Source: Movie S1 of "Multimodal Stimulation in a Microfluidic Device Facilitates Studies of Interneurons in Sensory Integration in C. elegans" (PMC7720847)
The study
The authors built a microfluidic chip that holds a single undrugged adult C. elegans in a channel, presses its body with air-driven membranes and switches the fluid at its head or tail, while neuron calcium is imaged.

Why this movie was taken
It is an example recording of the command interneuron PVC in a worm given two kinds of stimulus: a 1 s mechanical stimulus on the posterior region, then 30 s of 0.1% SDS at the tail. Left: fluorescence image (green) of a worm expressing GCaMP6, a calcium sensor that brightens when calcium rises; the white outline marks PVC. Genotype is not stated for the movie, probably the wild-type background. Right: PVC trace (ΔF/F0) against time, 0-180 s, drawn in full throughout; the red circle marks the current time. Vertical dashed lines mark stimuli: blue at about 30 s (apparently mechanical), red at 60 and 90 s (apparently SDS start and end). Playback 5x; 40x objective, 100 ms exposure; no scale bar.

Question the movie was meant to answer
Does PVC calcium change during the recording, and how does any change relate in time and size to each stimulus?

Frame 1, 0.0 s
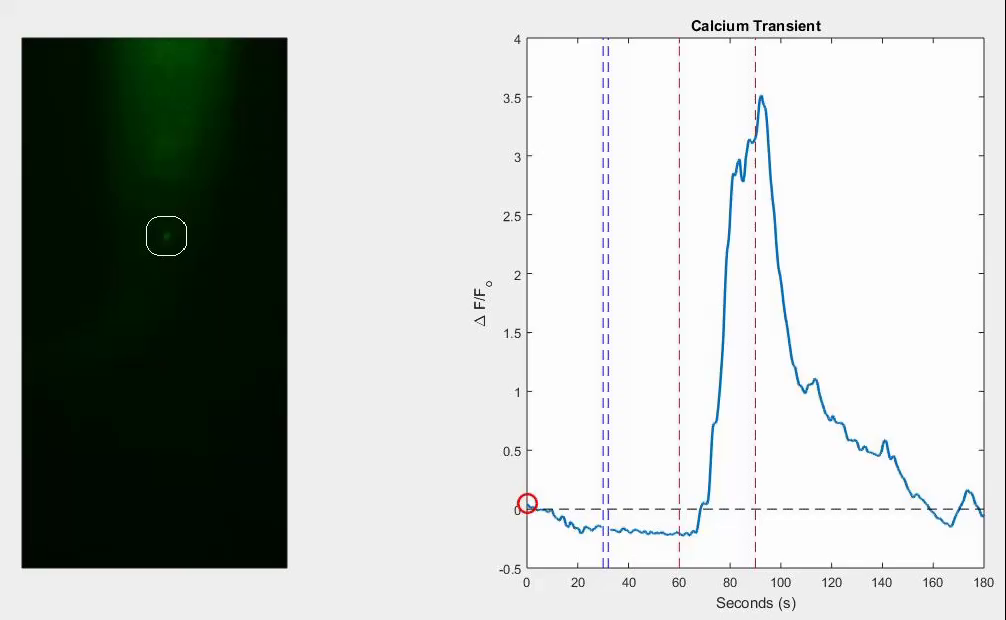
PVC is one of a left-right pair of command interneurons whose cell bodies sit in the lumbar ganglia of the tail and whose axons run forward along the ventral cord. From other work, PVC gathers posterior signals, including gentle touch through the PLM touch neurons, harsh touch through cells such as PVD, and chemical cues through the phasmid neurons PHA and PHB, whose cilia open to the outside at the tail. It then excites the B-type motor neurons that drive forward crawling, so a threat from behind can push the worm away.

The experiment asks how this one cell weighs two inputs: a 1 s press on the posterior body, then 30 s of SDS, a detergent repellent, at the tail. GCaMP6 reports the calcium that enters or is released as PVC depolarises.

Right now PVC is at rest, with no stimulus given. Its cell body is only a faint spot inside the outline, and ΔF/F0 is about 0.05, essentially baseline. The broad glow tapering toward the cell is probably intestinal autofluorescence, which would place PVC just behind the gut. The dim spot means low calcium, not silence, since GCaMP6 cannot show small voltage changes.

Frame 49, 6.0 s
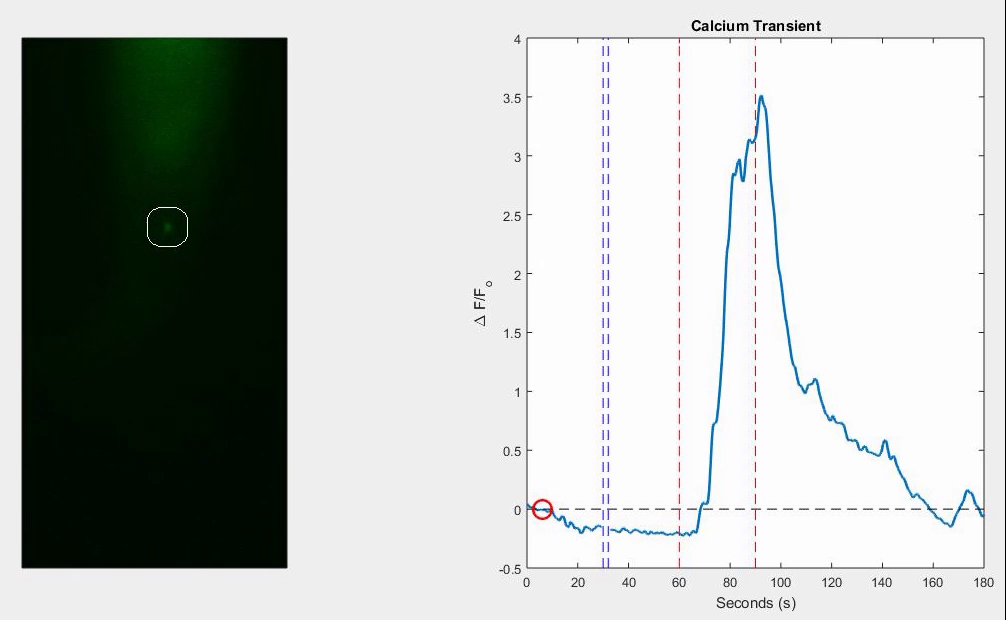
PVC stays at rest, with no sign that it is being driven. ΔF/F0 slips from about 0.05 to 0 in the first few seconds and then holds flat, and the cell body remains a faint spot. A drop this small, with no stimulus given, probably reflects early GCaMP6 bleaching or a slight change in focus, though a small fall in resting calcium cannot be excluded.

The cell body shifts slightly headward, mostly in the first 3 s, then settles. The worm is undrugged, so its body-wall muscles can still contract against the channel, and the tail was probably just being pulled or relaxing into place. PVC's calcium does not rise with this shift, so neither the small movement nor any stretch it caused measurably excited the cell. That gives a quiet baseline against which to judge the press at 30 s.

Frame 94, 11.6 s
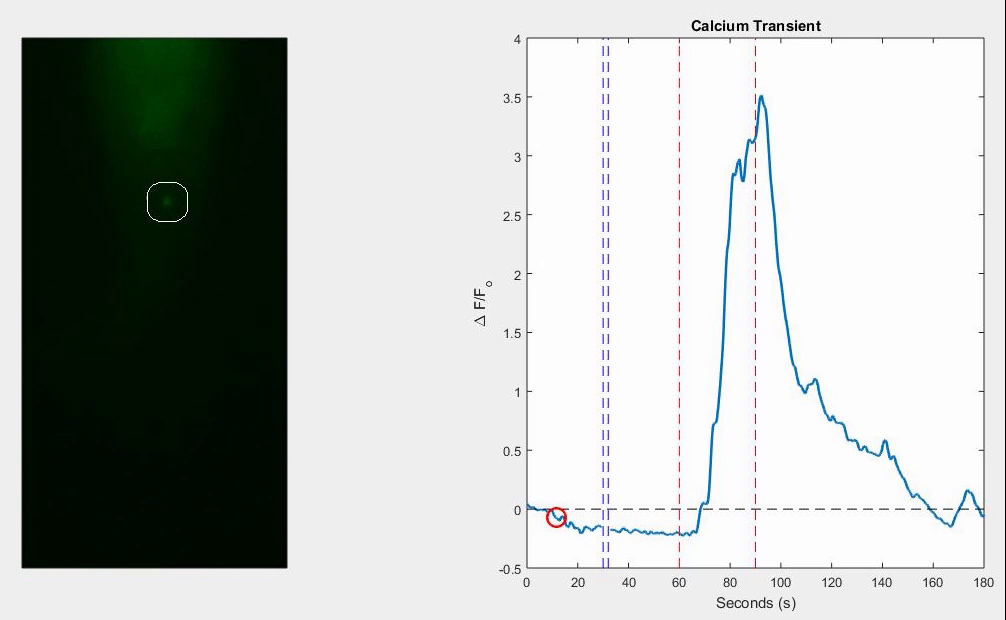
The worm's tail makes a second, quicker move headward and begins to bend or roll, and PVC is not excited with it. The cell body creeps headward by about half its width from 8 to 10.9 s, then jumps by about twice its width in under a second. The rear edge of the gut glow moves with it, but the gut also swings sideways relative to PVC by nearly a cell width. Body-wall muscle is therefore probably shortening the posterior unevenly, bending or rolling it, or the undrugged worm pushes forward slightly in the channel.

PVC promotes forward movement, yet its GCaMP6 signal falls, from about 0 to -0.07. This fits other work in which AVB, more than PVC, supports spontaneous forward crawling: removing AVB shortened forward runs strongly, while removing PVC did not [PMC3788333]. A single small shift cannot test that here.

The fall begins near 10 s, just before the main shift, so movement alone may not explain it. Bleaching, a small change in focus or a slight drop in resting calcium all remain possible, and smoothing of the trace could blur the order. No stimulus has been given, so this is baseline drift rather than a response.

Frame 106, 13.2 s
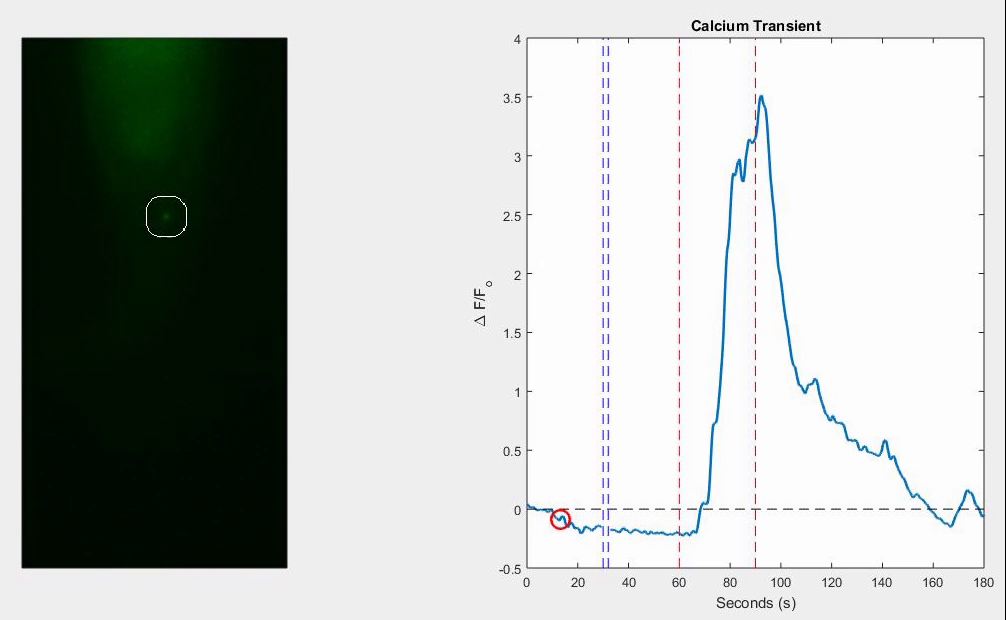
The worm's tail slides back away from the head while it keeps bending or rolling, and PVC stays unexcited. The cell body moves tailward steadily over about 1.5 s, by more than its own width. The rear end of the gut glow follows, but it also swings further to the same side, by almost another cell width relative to PVC, so the posterior is not moving as one rigid unit. This reversal makes the earlier headward pull look less like the start of sustained forward crawling. Probably some body-wall muscles relaxed and the elastic cuticle and internal pressure re-lengthened the body while muscle on one side kept it bent. A brief backward push, normally driven by the AVA command neurons and A-type motor neurons, is also possible, and the tail alone cannot separate the two.

PVC's ΔF/F0 goes only from about -0.07 to -0.09, within the small wobble of the trace. The signal does not recover as the cell moves back, so position along the channel alone does not explain the earlier fall. A change in depth during the bend or roll, bleaching or slightly lower resting calcium remain possible.

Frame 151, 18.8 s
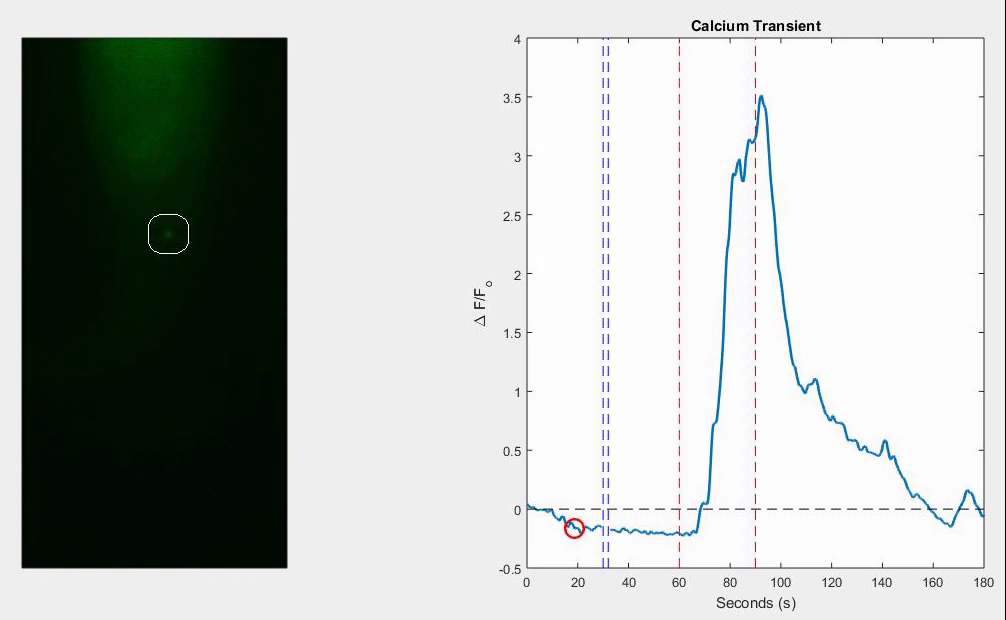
The undrugged worm keeps shuttling its tail while PVC stays unexcited. The cell body slides a little further tailward until about 14 s, is pulled headward by about twice its own width in under a second, regains that distance by about 17 s, then creeps further tailward and ends behind where it started. The rear of the gut moves with it, and swings sideways and part of the way back during the pull and return. A quick pull and a return that slows as it goes fit a brief, uneven contraction of body-wall muscle followed by elastic re-lengthening, although weak crawling attempts in both directions would look similar from the tail alone.

PVC's ΔF/F0 wobbles between about -0.06 and -0.15, then reaches about -0.16, with no upward transient at the pull or the return. The signal is lower at the end than at 14 s, although the cell is tailward both times, which again argues against position along the channel as the main cause. Gradual GCaMP6 bleaching, a depth change or slightly lower resting calcium remain possible. The movement may excite touch neurons, but any such input does not visibly raise PVC calcium.

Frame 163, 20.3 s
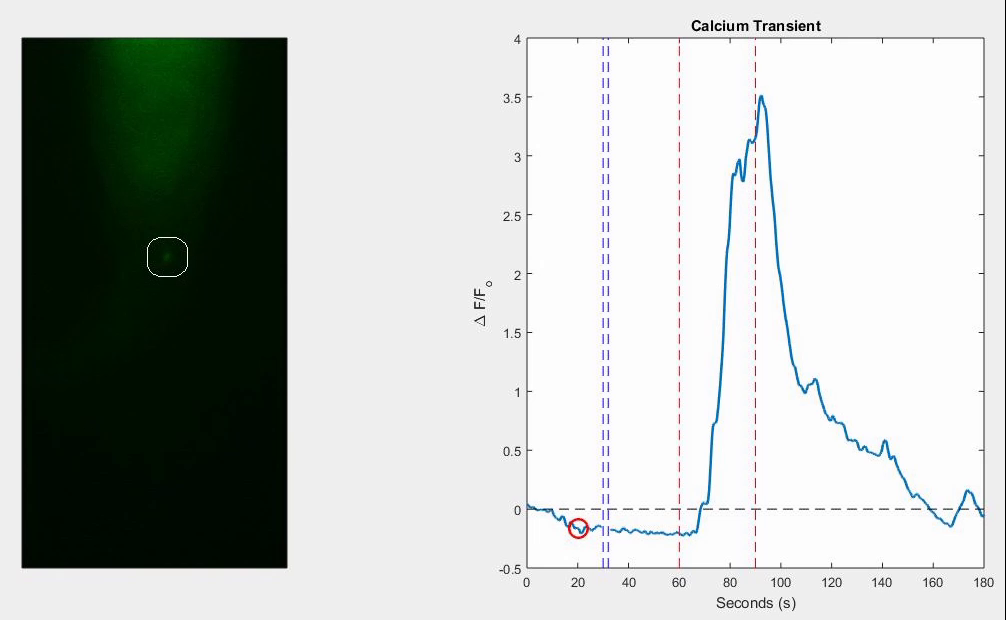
The worm's tail keeps sliding away from the head, now faster, while PVC stays unexcited. The cell body creeps tailward until about 19.5 s, then moves more quickly, travelling over twice its own width in all. The gut follows and swings slightly sideways relative to PVC, which suggests that the posterior body is also bending or rolling a little.

This late speeding-up weakens my earlier preference for elastic re-lengthening alone, because passive recoil should usually slow as the body nears its resting length. An active backward push by body-wall muscle is now more plausible, although a second muscle group relaxing or a pressure shift in the channel could do the same.

PVC's ΔF/F0 stays near -0.16 throughout. A flat signal would fit backward movement, which in other work is driven mainly by AVA and the A-type motor neurons, but PVC was equally quiet during the headward pulls, so its calcium does not reveal the direction here.

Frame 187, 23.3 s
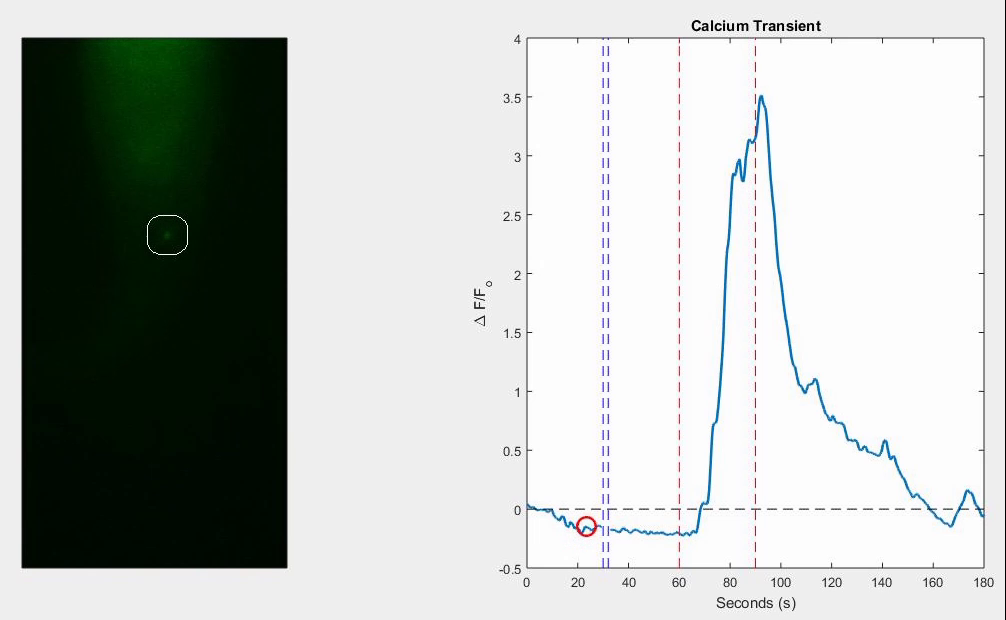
The worm's tail stops sliding back and is pulled toward the head again, without a clear calcium response in PVC. The cell body eases tailward until about 20.8 s, pauses for about a second, then moves headward by more than twice its own width, mostly between 22.3 and 22.8 s. The gut moves with it, and the faint tail tissue behind PVC appears to swing closer to the body's long axis. Body-wall muscle is probably shortening or straightening the posterior, or the worm is attempting to crawl forward. Posterior contraction in the defecation cycle could also cause one such pull, but in other work that cycle takes roughly 45-50 s, so it cannot easily explain these repeated, closely spaced pulls.

PVC's ΔF/F0 dips to about -0.20 near 21.3 s and returns to about -0.15. This small recovery spans the pull, but lies within the baseline wobble; it could reflect a depth change or slight depolarisation. It also shows that bleaching alone does not set the signal from moment to moment.

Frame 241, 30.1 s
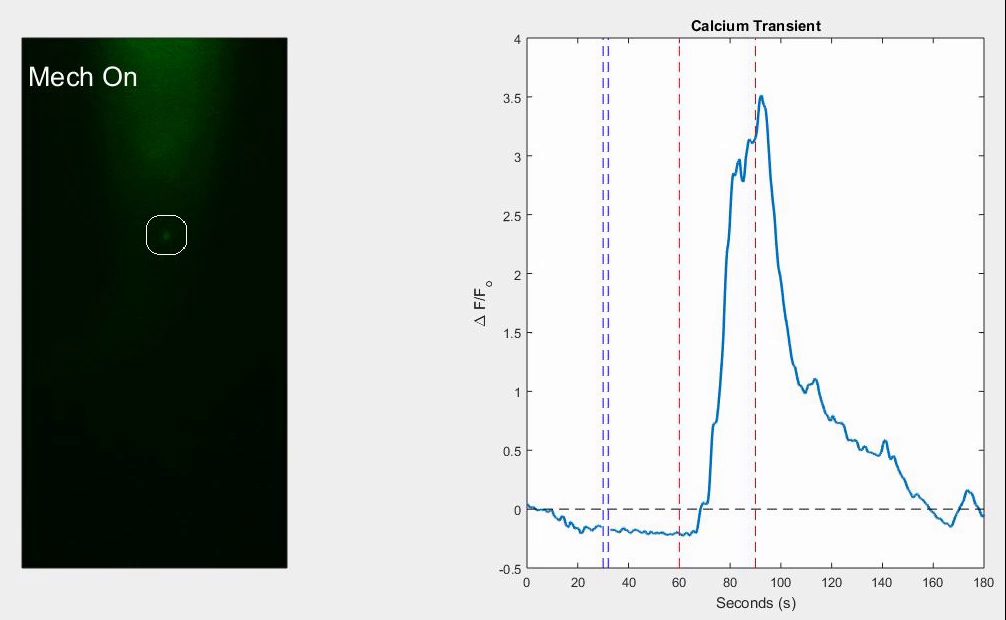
The press on the posterior body has just begun, and PVC shows no visible calcium response yet. Its cell body is still a faint spot, but 30.1 s is probably too early to judge: touch neurons can open their mechanosensory channels within milliseconds, whereas signalling to PVC and the GCaMP6 rise take longer. The trace also breaks between about 30 and 32 s, probably because compression makes the fluorescence unreliable, so a brief transient during the press could be missed.

Before the press, PVC stays quiet at about -0.14 to -0.18. The tail is steadier than before: the cell body moves slightly headward, holds until about 27.8 s, eases tailward, then returns by 30.1 s. The gut swings sideways relative to PVC, starting by 28.9 s and further by 30.1 s. The early part is probably the worm's own bending or rolling, and the membrane may add to the later part. The flat, steadier baseline suggests that the earlier fall has levelled off.

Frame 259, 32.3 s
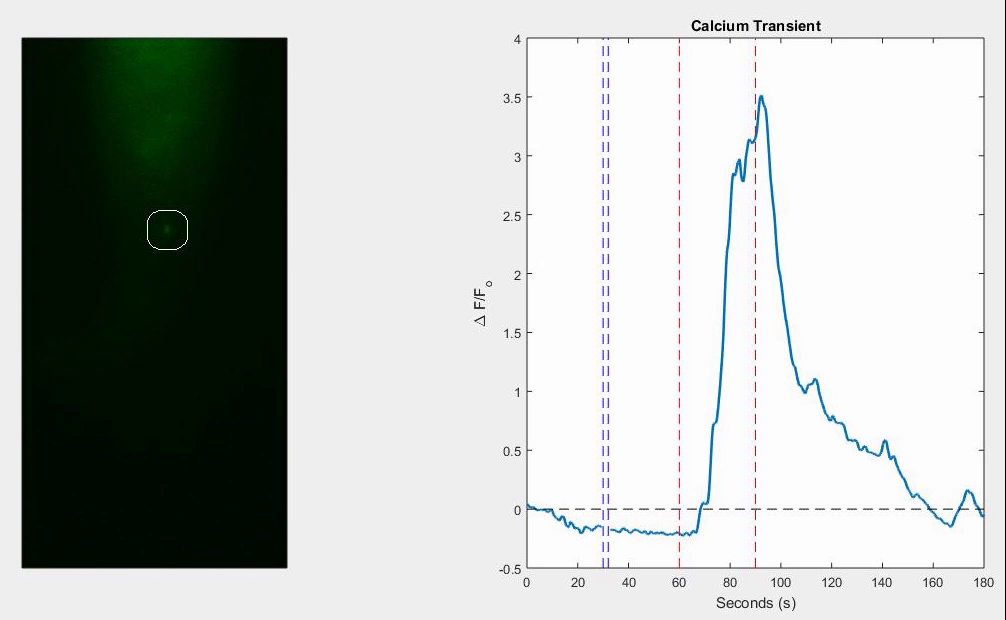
PVC goes through the press and its release without a clear calcium response. Its cell body stays visible throughout and brightens by only about a tenth, while granules in the gut also look sharper, so a small focus change under the press is the likelier cause. ΔF/F0 is about -0.17 when the trace resumes, much as before. The images therefore bridge the gap in the trace and make even a brief strong response unlikely; only a very small one could hide. The outline disappears partway through, but the cell body can still be followed, so the missing values may have been excluded on purpose.

This silence is not because a press cannot drive PVC. In the authors' companion recording, where a 1 s press follows a brief SDS pulse, the PVC cell body becomes about ten times brighter within 2 s of the press.

The "Mech On" label lasts almost 2 s, longer than the stated 1 s press, perhaps including valve or membrane delays. Meanwhile PVC moves headward by less than its own width, and the gut's rear edge shifts sideways relative to it, so the tissue deforms or the worm moves. Here the press may have excited touch neurons too weakly to drive PVC, or their input may have been offset by inhibition; neither is imaged.

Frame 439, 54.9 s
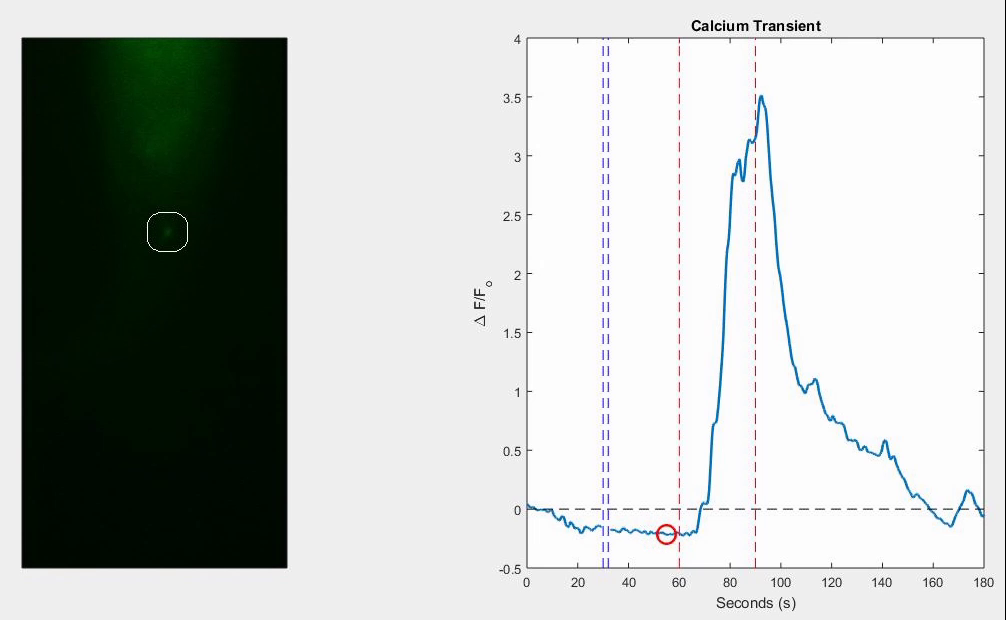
PVC stays quiet for about 23 s after the press, so a delayed or slowly building calcium response now looks unlikely. ΔF/F0 drifts only from about -0.17 to -0.21, and the cell body remains a faint spot. An insensitive reporter is a poor explanation, because the fully drawn trace shows the same cell giving a large signal later. More probably, this press recruited too little touch input, or PVC received only subthreshold depolarisation, which GCaMP6 can miss; one trial cannot separate these.

The worm does move soon after release. Between about 33 and 34 s the tail is pulled headward by roughly the cell body's width, then PVC slides tailward by about three times its width by 37.6 s. This could be a touch-evoked twitch that bypasses PVC, but similar pulls came before any stimulus, so a spontaneous contraction of body-wall muscle is equally likely. PVC's calcium follows neither movement. The cell stays tailward until about 44 s, moves headward by about 47 s and then only creeps. The slow continued decline means my suggestion that the baseline had levelled off was slightly too strong; bleaching or slightly lower resting calcium could explain it. PVC thus approaches the SDS stimulus from a low, steady baseline.

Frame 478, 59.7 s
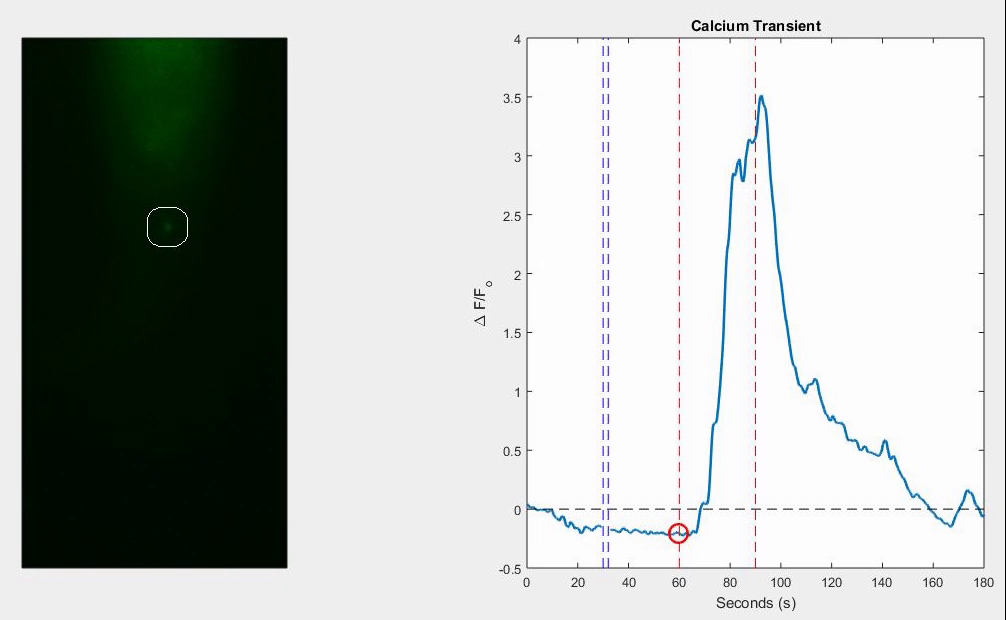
PVC remains at rest up to the moment the SDS is due, so the cell enters the chemical test without carrying over any visible excitation from the press. Its cell body is still a faint spot, and ΔF/F0 stays near -0.20 to -0.21, with changes no larger than the usual wobble. The tail is also quiet: PVC creeps headward by less than its own width, with the gut's rear edge following, probably through slight muscle shortening.

Because fluorescence is now about a fifth below the reference F0, a coming rise should be judged from this level rather than from zero. In other work, the phasmid neurons PHA and PHB detect SDS at the tail, and PHB synapses directly onto PVC and AVA. At 59.7 s the detergent has not nominally been switched on, so the absence of a response says nothing yet about that pathway.

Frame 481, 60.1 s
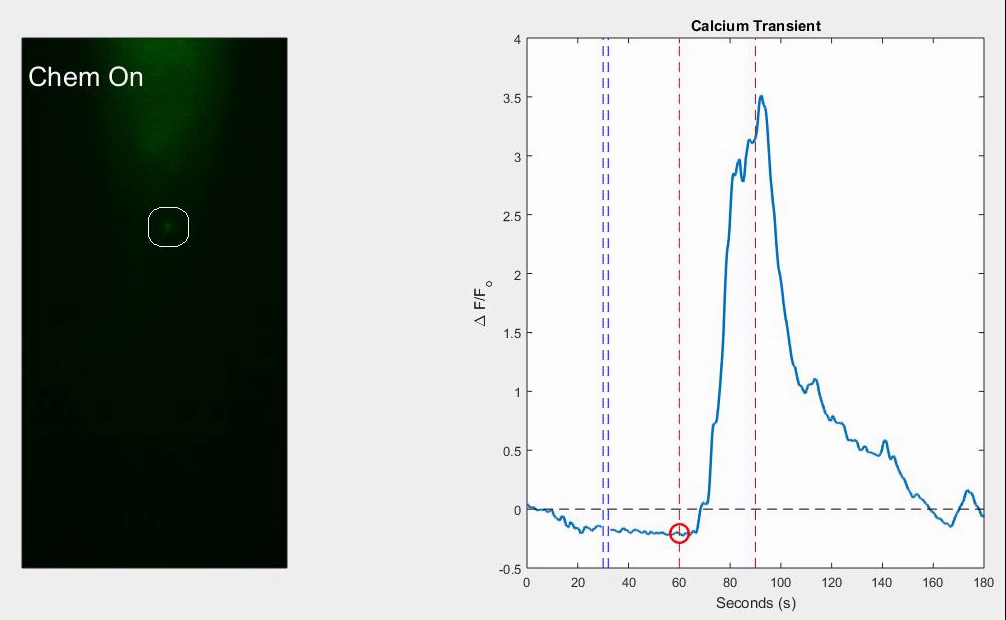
PVC shows no calcium response as the SDS step begins, and none should be expected yet. The "Chem On" label has just appeared, but the cell body is the same faint spot, ΔF/F0 stays near -0.21, and the tail barely moves. Switching the fluid therefore does not immediately jolt the tail or disturb PVC's signal.

At most a few tenths of a second have passed. The detergent must still replace the fluid around the tail and reach the phasmid cilia, where PHA and PHB would sense it; those neurons must then signal to PVC, and calcium must build up before GCaMP6 brightens. The fully drawn trace stays low until about 67 s, so the eventual rise lags the switch by roughly 7 s. Synaptic transmission alone should be much faster, so that delay probably includes slow SDS delivery, gradual sensory recruitment or slow build-up of excitation in the circuit; this recording cannot separate them.

